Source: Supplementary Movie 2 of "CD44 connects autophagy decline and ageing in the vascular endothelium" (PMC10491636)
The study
The authors study the adhesion molecule CD44 in autophagy and ageing, mainly in human and mouse vascular endothelial cells. They also use the nematode Caenorhabditis elegans, in which they picked the gene clec-31 by sequence similarity to CD44, and change its level to test whether it affects autophagy and ageing.

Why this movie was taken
It is part of the motility assay. The nematodes were fed bacteria making double-stranded RNA against clec-31 (RNAi knockdown). A companion movie, Supplementary Movie 1, shows control nematodes fed bacteria with the empty vector. Motility was recorded with a CCD video camera under a stereomicroscope, at 20 °C; the related counts of body bends were made on Day 7 of the assay, but the age in this movie is not stated separately. There is a single panel showing one round field of view, with no fluorescent marker described; colours are not reporters. No clock or scale bar is visible in the frames supplied, and the real frame interval is not stated.

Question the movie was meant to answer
How does a nematode with clec-31 knocked down move?

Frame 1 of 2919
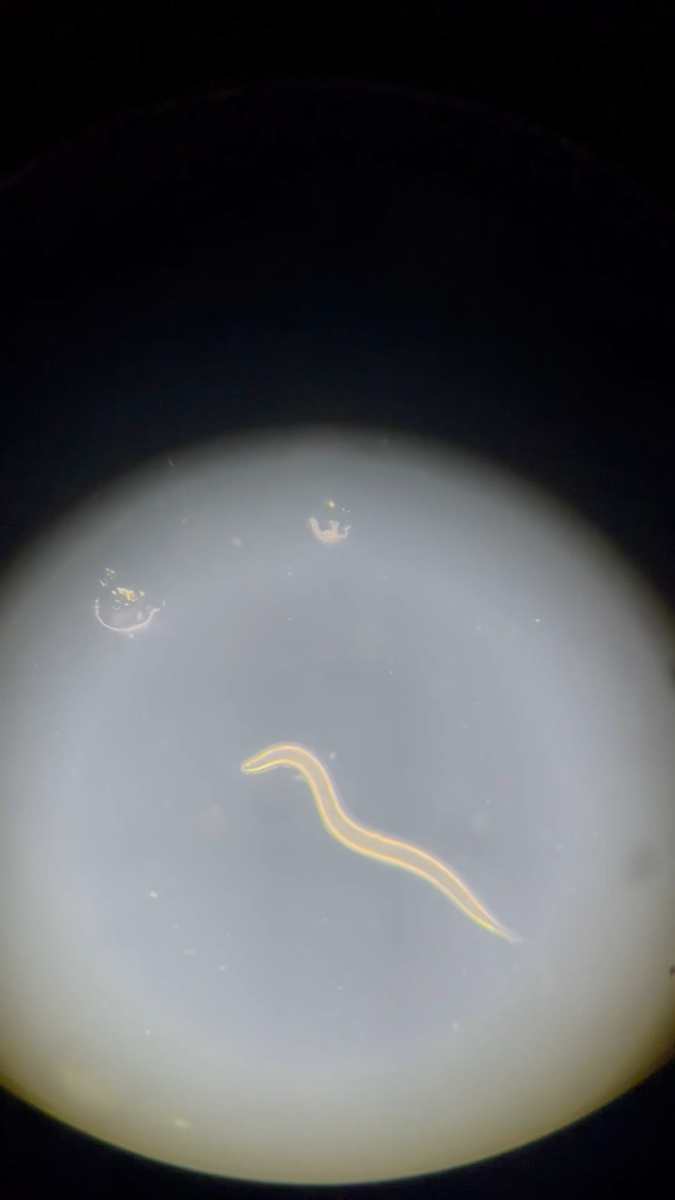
A single *C. elegans* lies in the field, an animal whose movement reads out its nerves and muscles together. Its body-wall muscle runs in four lengthwise strips beneath the cuticle and pulls against a pressurised body cavity. From work in other worms, cholinergic motor neurons contract one side while GABAergic neurons relax the opposite side, and stretch feedback helps pass each bend along the body. The worm lies on its side, so these dorsal and ventral contractions bend it within the plane we see.

Motility normally declines with age as muscle and neuromuscular signalling deteriorate. Here the worm has eaten bacteria making clec-31 double-stranded RNA, which should lower that transcript in many tissues, though neurons often respond weakly to feeding RNAi. The experiment asks whether this loss alters movement, possibly through autophagy; the frame cannot show knockdown efficiency or autophagy itself.

The worm holds a sinusoidal posture, with a strong bend behind the blunt, presumably head end and shallower opposite bends toward the finely tapered tail. Muscle tone therefore appears to be patterned along the body, with no sign of a limp or rigidly straight animal. Whether it is crawling, reversing or pausing needs later frames, as does any comparison with controls.

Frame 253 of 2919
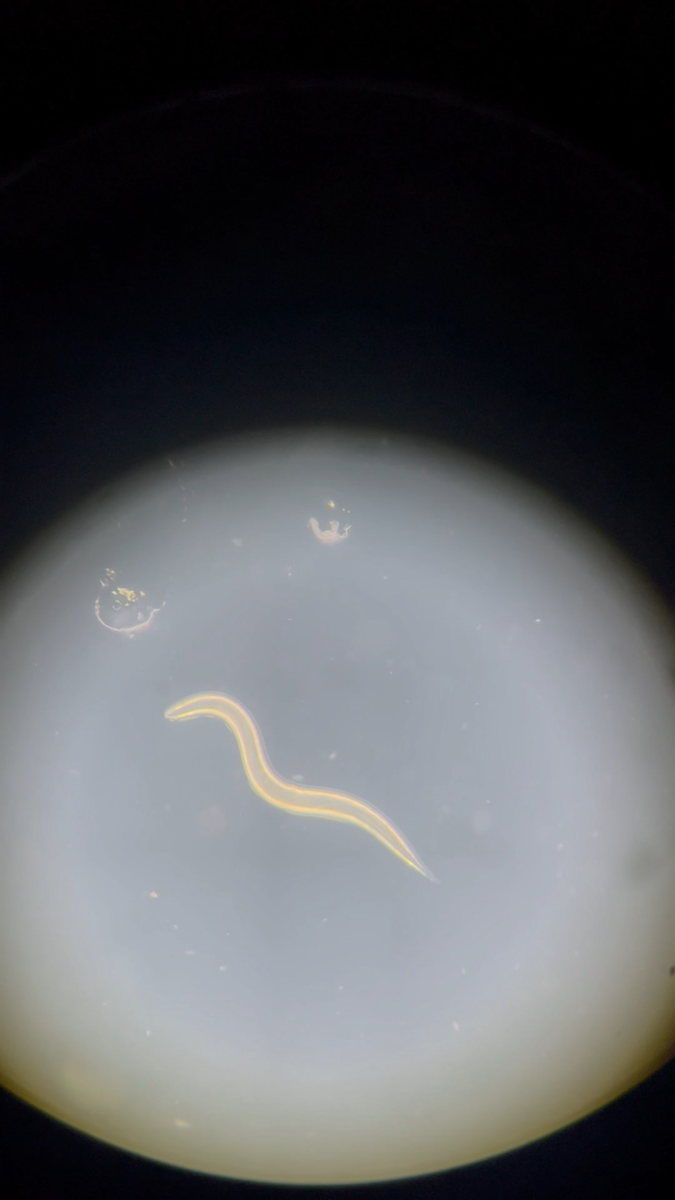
The worm is crawling forward: it completes about one full undulation and leads with the blunt end, which supports calling that end the head. The head bends to one side, swings across to the other, then returns, and each bend passes back toward the tail. This sequence fits B-type cholinergic motor neurons, which drive forward crawling in other worms, being recruited in turn by stretch from the segment ahead; the movie cannot show that circuit directly.

Both head and tail advance past stationary debris by roughly a quarter of a body length, without a pause or reversal. The bends also drift tailward relative to the debris, so some of the wave is lost as slip instead of becoming forward progress.

The knockdown animal can therefore alternate dorsal and ventral contraction and propagate it along the body. One cycle takes about 250 frames, but without a known frame interval or the matched control, this cannot be called slow or normal.

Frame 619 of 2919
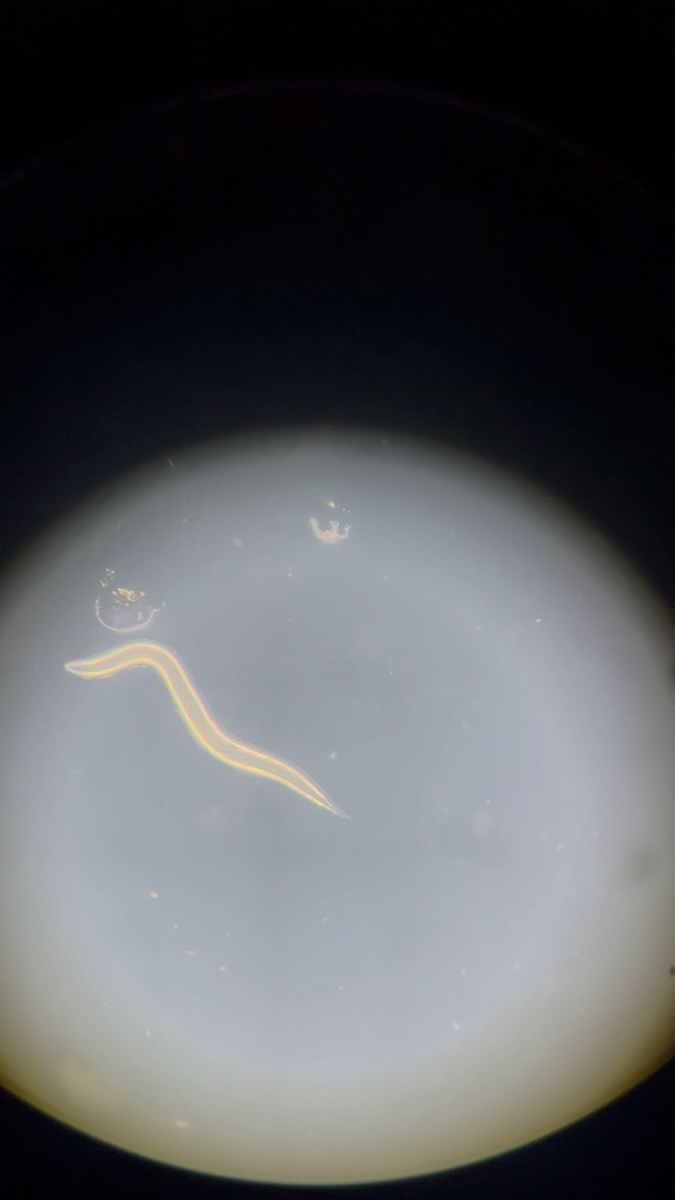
The worm keeps crawling forward, repeating the same head-led rhythm without stopping or reversing. Its head swings toward the debris, holds a deep bend there, then swings back, and by frame 558 the body has returned almost to its frame-253 posture. That puts this cycle near 300 frames, somewhat longer than my earlier estimate of 250, though coarse sampling limits the comparison. Head and tail both advance by roughly a third of a body length.

The nose comes very close to the debris edge around frame 497 and then turns away. In other worms, nose touch can trigger reversal through sensory neurons such as ASH. Here the turn fits the ongoing undulation, so it does not demonstrate a touch response.

Each bend becomes shallower as it reaches the posterior, which is nearly straight for part of the cycle. Such tapering also occurs in healthy crawlers, so it is not evidence of muscle weakness. Neuromuscular patterning remains regular under clec-31 RNAi.

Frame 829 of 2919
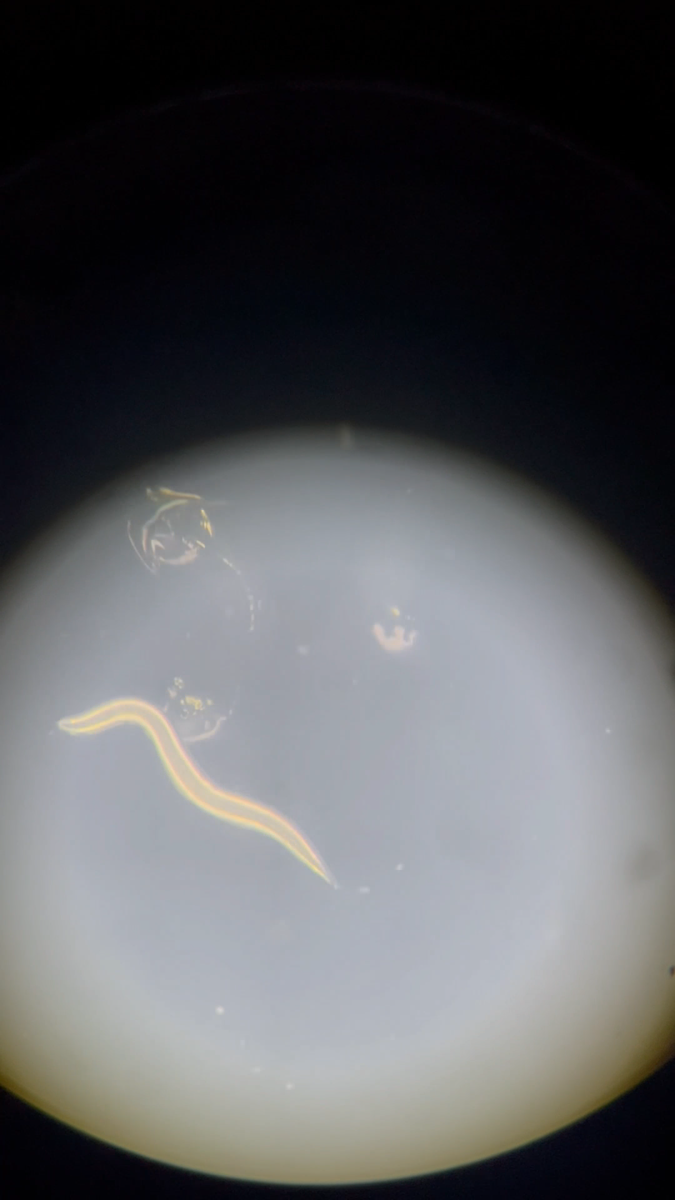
The worm completes another forward undulation, and its pattern generator now runs a little faster: the posture at frame 829 nearly matches frame 619, giving a cycle of about 210 frames. The longer second cycle was therefore not the start of progressive slowing; the rhythm simply varies from cycle to cycle.

The head first bends toward the debris, deepening to frame 724, then the nose swings away while that bend travels back through the neck. Measured against the debris, because the whole field jumps before frame 829, head and tail both advance about a quarter of a body length. That is less than the body's wavelength, so slip persists.

The neck passes along the debris edge from frame 759, apparently touching it. In other worms, anterior touch sensed by ALM and AVM neurons can trigger reversal. None is visible here, but weak contact or habituation could explain that, so it does not reveal a sensory defect from clec-31 RNAi.

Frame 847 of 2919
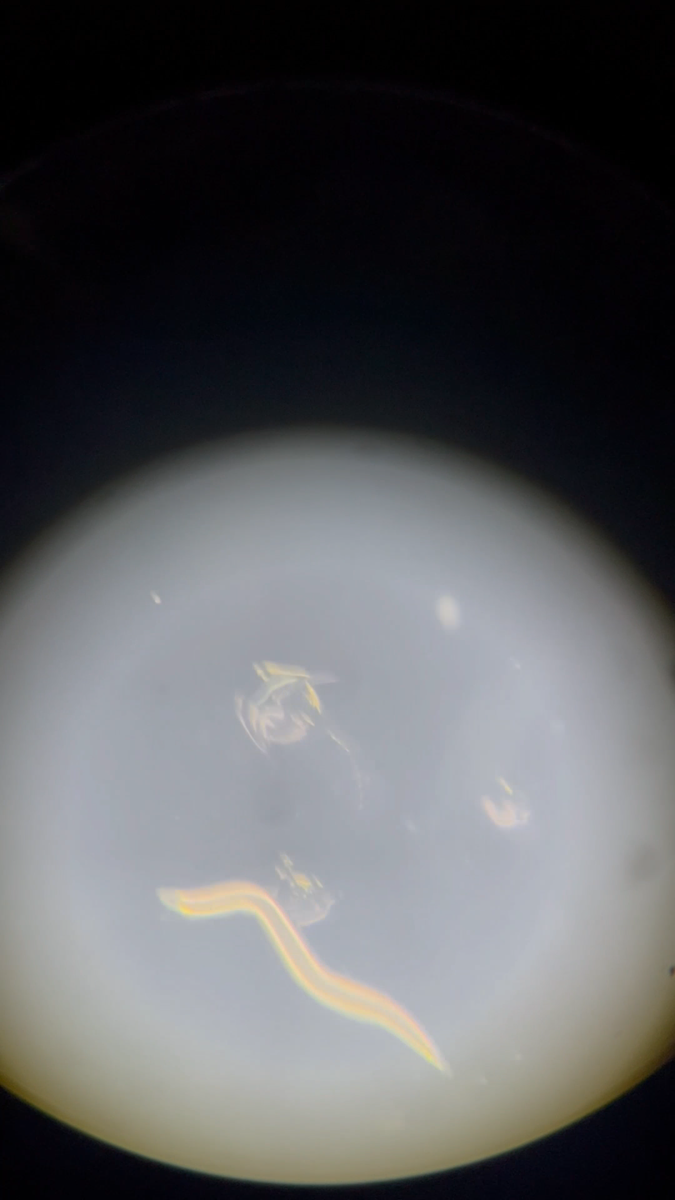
The worm makes no measurable progress of its own here: its posture and its place beside the debris stay almost the same while worm and debris travel together across the view. The plate or camera was probably moved to re-centre the animal, so this displacement must not be counted as crawling. The brief apparent thickening of the body is motion blur, not muscle contraction or swelling.

At the earlier rhythm of about 210–300 frames per undulation, these 18 frames cover less than a tenth of a cycle. The body wave would barely advance in that time, so the unchanged bends do not show that the motor circuit has paused.

Moving the plate may also stimulate the animal mechanically. In other worms, a plate tap activates touch receptor neurons and often triggers reversal. No backing away from the debris is visible yet, but the interval is too short to judge touch responsiveness under clec-31 RNAi.

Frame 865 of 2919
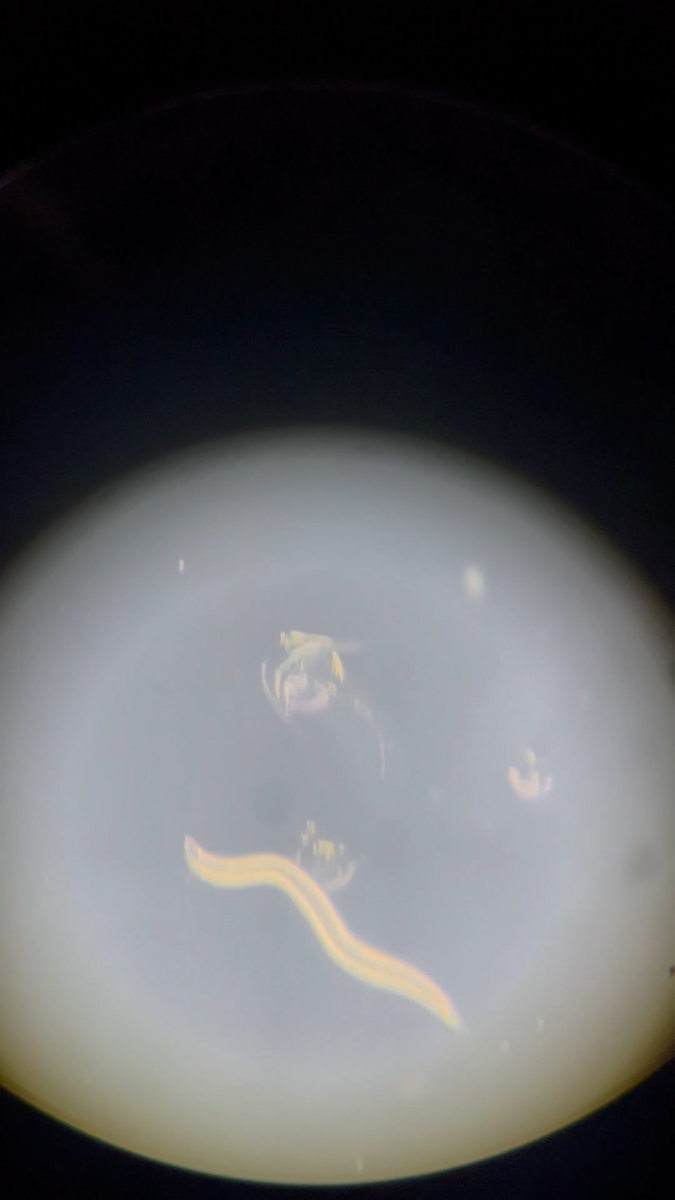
The worm begins a new head bend: the nose swings toward the debris side, curling opposite to the neck bend behind it. This is a real movement of the animal, because it grows steadily from frame 850 to 865 after the continuing shift of the whole field is discounted. The neck and midbody bends barely change, while the tail edges forward by at most a few percent of a body length.

The front therefore changes curvature before the rest. In other worms, head muscles receive their own input from motor neurons such as SMD and RMD, which steer the nose and help start each body wave. That circuit probably acts here too, and the swing could be either the next locomotor bend or a brief exploratory head movement. Only a bend travelling tailward in later frames would tell them apart.

No reversal has followed the field shift, so any mechanical disturbance has not visibly interrupted forward posture. Head control remains active under clec-31 RNAi.

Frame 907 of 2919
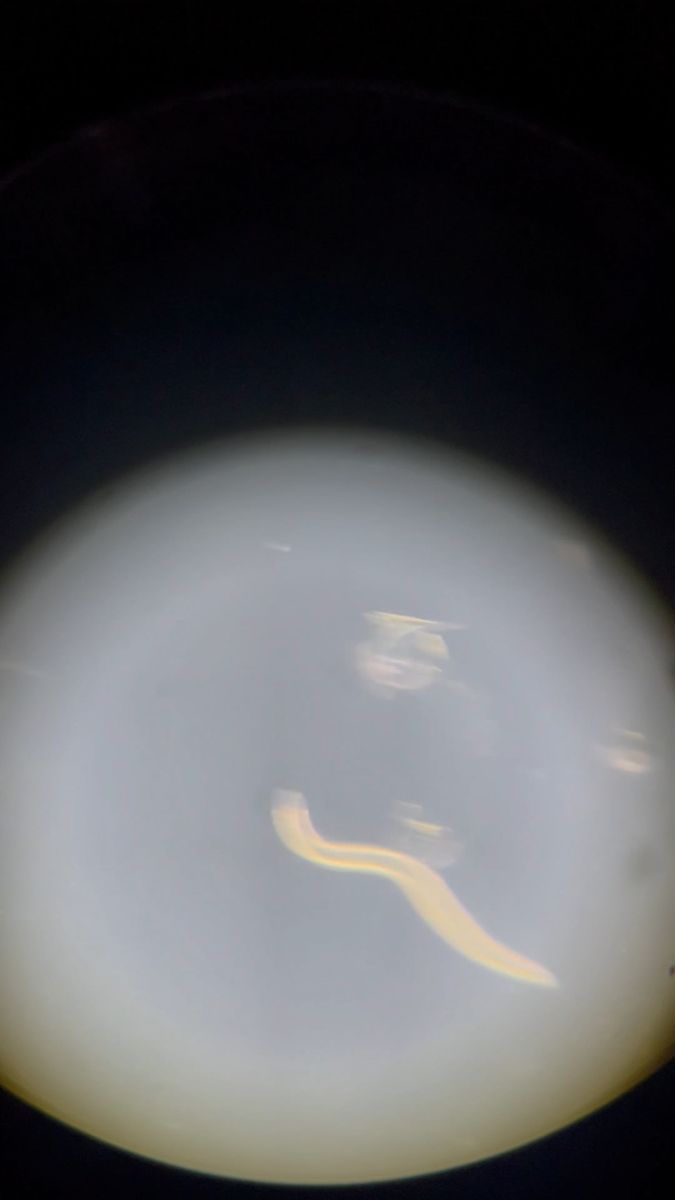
The worm is turning its head swing into a locomotor bend, which settles the question from frame 865 in favour of forward crawling over a brief exploratory movement. The nose keeps curling toward the debris side, so the bend behind it deepens and comes to lie farther back along the body. At the same time, the opposite bend beside the debris shifts tailward and flattens, and the small curve near the tail smooths out.

Measured against the debris, head and tail both advance by roughly 6–8% of a body length, close to the earlier pace. The bends move back along the body faster than the body moves forward, so slip continues at about the earlier level. Head motor neurons probably set the new curvature, with stretch-sensitive B-type neurons passing it back, though neither is visible.

The field shifts again around frames 886 and 907, and the resulting blur falsely thickens the body. The worm still does not reverse, but the strength of any mechanical stimulus is unknown, so this is no test of touch sensitivity under clec-31 RNAi.

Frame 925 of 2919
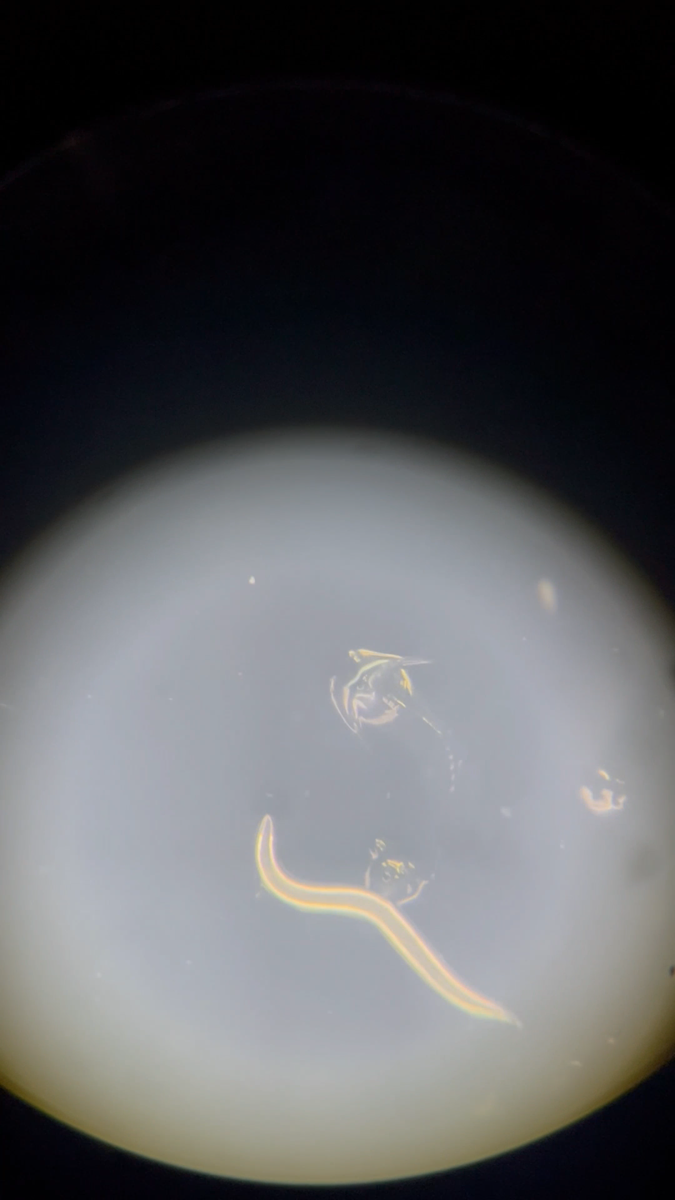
The worm continues the same forward undulation, with its nose curling slightly farther toward the debris side while the neck bend behind it remains strong. Measured against the debris, the head advances by about 2–3% of a body length and the tail follows by a similar small amount. These 18 frames cover less than a tenth of a cycle, so this matches the earlier pace.

The interval is too short to show the bend beside the debris drifting clearly, so it gives no sign that slip has stopped. On agar, other worms are pressed down by a thin water film and resist sideways motion more than lengthwise sliding, so muscle bending becomes forward thrust. That probably applies here, though incompletely: if sideways resistance were very large, the bends would have stayed fixed on the substrate during the earlier cycles.

The body regains its uniform width once the field is sharp, confirming that the earlier thickening was blur. Another brief field shift around frame 919 brings no visible reversal or pause under clec-31 RNAi.

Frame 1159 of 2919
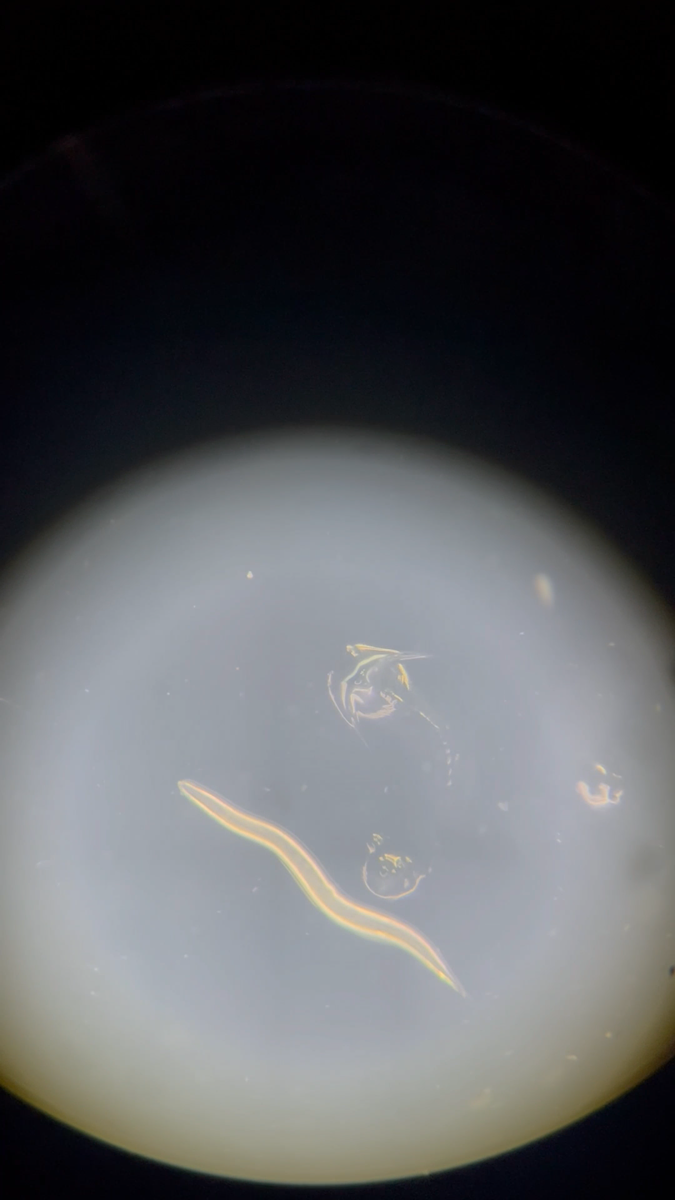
The worm slows sharply and its body flattens, the first clear departure from its steady rhythm. It finishes the wave already under way: the head swings away from the debris by frame 1003, holds that bend to about 1042, then curls its nose back by 1081. That last curl does not deepen into a strong body bend; it largely straightens by 1159. The tail advances about 15% of a body length relative to the debris, mostly before frame 1081, then almost stops without reversing.

At 210–300 frames per cycle, the worm should be near its frame-925 posture, yet the large neck bend has not re-formed and the midbody bends barely move. Head steering therefore outlasts propulsion for a while. Probably drive to the B-type motor neurons has dropped, as in the brief pauses and dwelling of healthy worms. Muscle fatigue or ageing could also contribute, so one slowdown cannot be assigned to clec-31 RNAi; recovery would argue against lasting muscle failure.

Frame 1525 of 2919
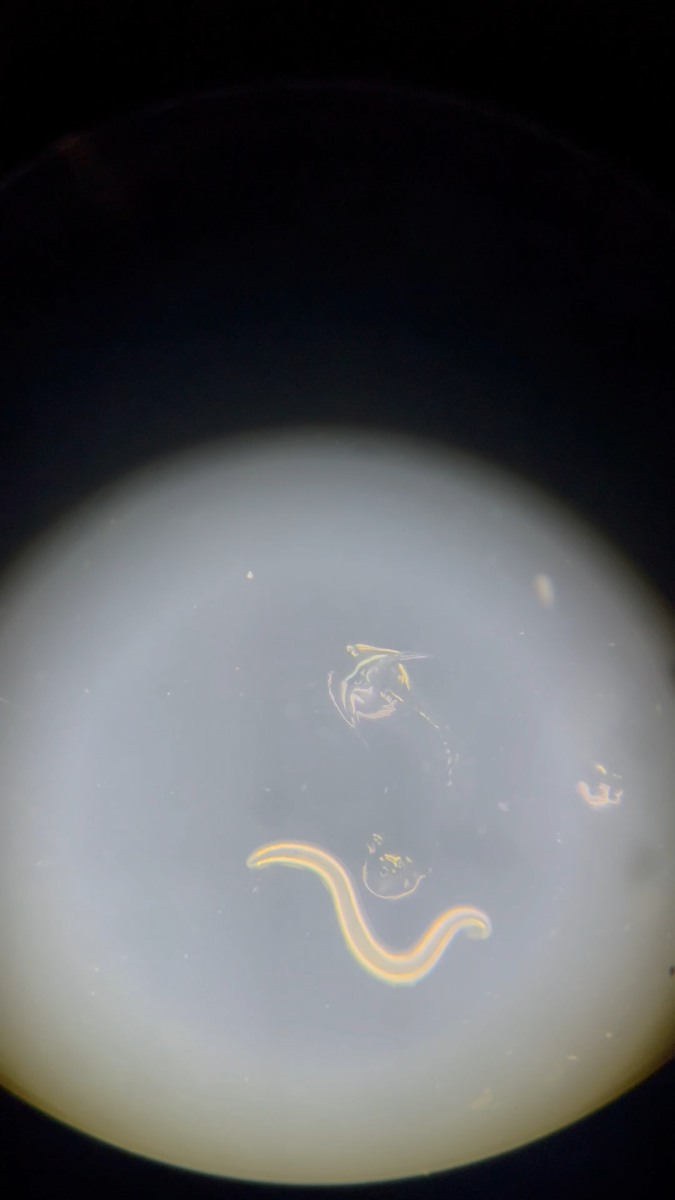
The worm ends its pause by switching into reverse, after one abortive attempt. Through about frame 1211 the body bends stay parked while the nose alone flexes slightly, so head steering persists without propulsion. From about 1221 to 1291 the bends then run headward: the neck bend travels into the nose, the midbody bend follows it, and the body is left almost straight. The nose hook near 1261–1281 is therefore this backward wave arriving, not separate steering. It hardly displaces the worm, perhaps because so little bend was left to push with.

The tail then bends one way (1331–1401) and sharply the other (1461). This deep posterior bend stays almost fixed against the debris while the body slides back through it. From about 1430 backing is sustained and soon exceeds the earlier forward pace by about twofold; between 1461 and 1525 the nose is pulled back by about a quarter of a body length.

In other worms, AVA, AVD and AVE command interneurons drive A-type motor neurons, whose own rhythm can power backward waves (PMC5780044); that switch probably happened here, first weakly and then fully. The plate stays still and no trigger is visible, so the reversal may be spontaneous. The return of strong, fast bending argues against lasting muscle failure at the pause, but one pause and reversal cannot be assigned to clec-31 RNAi.

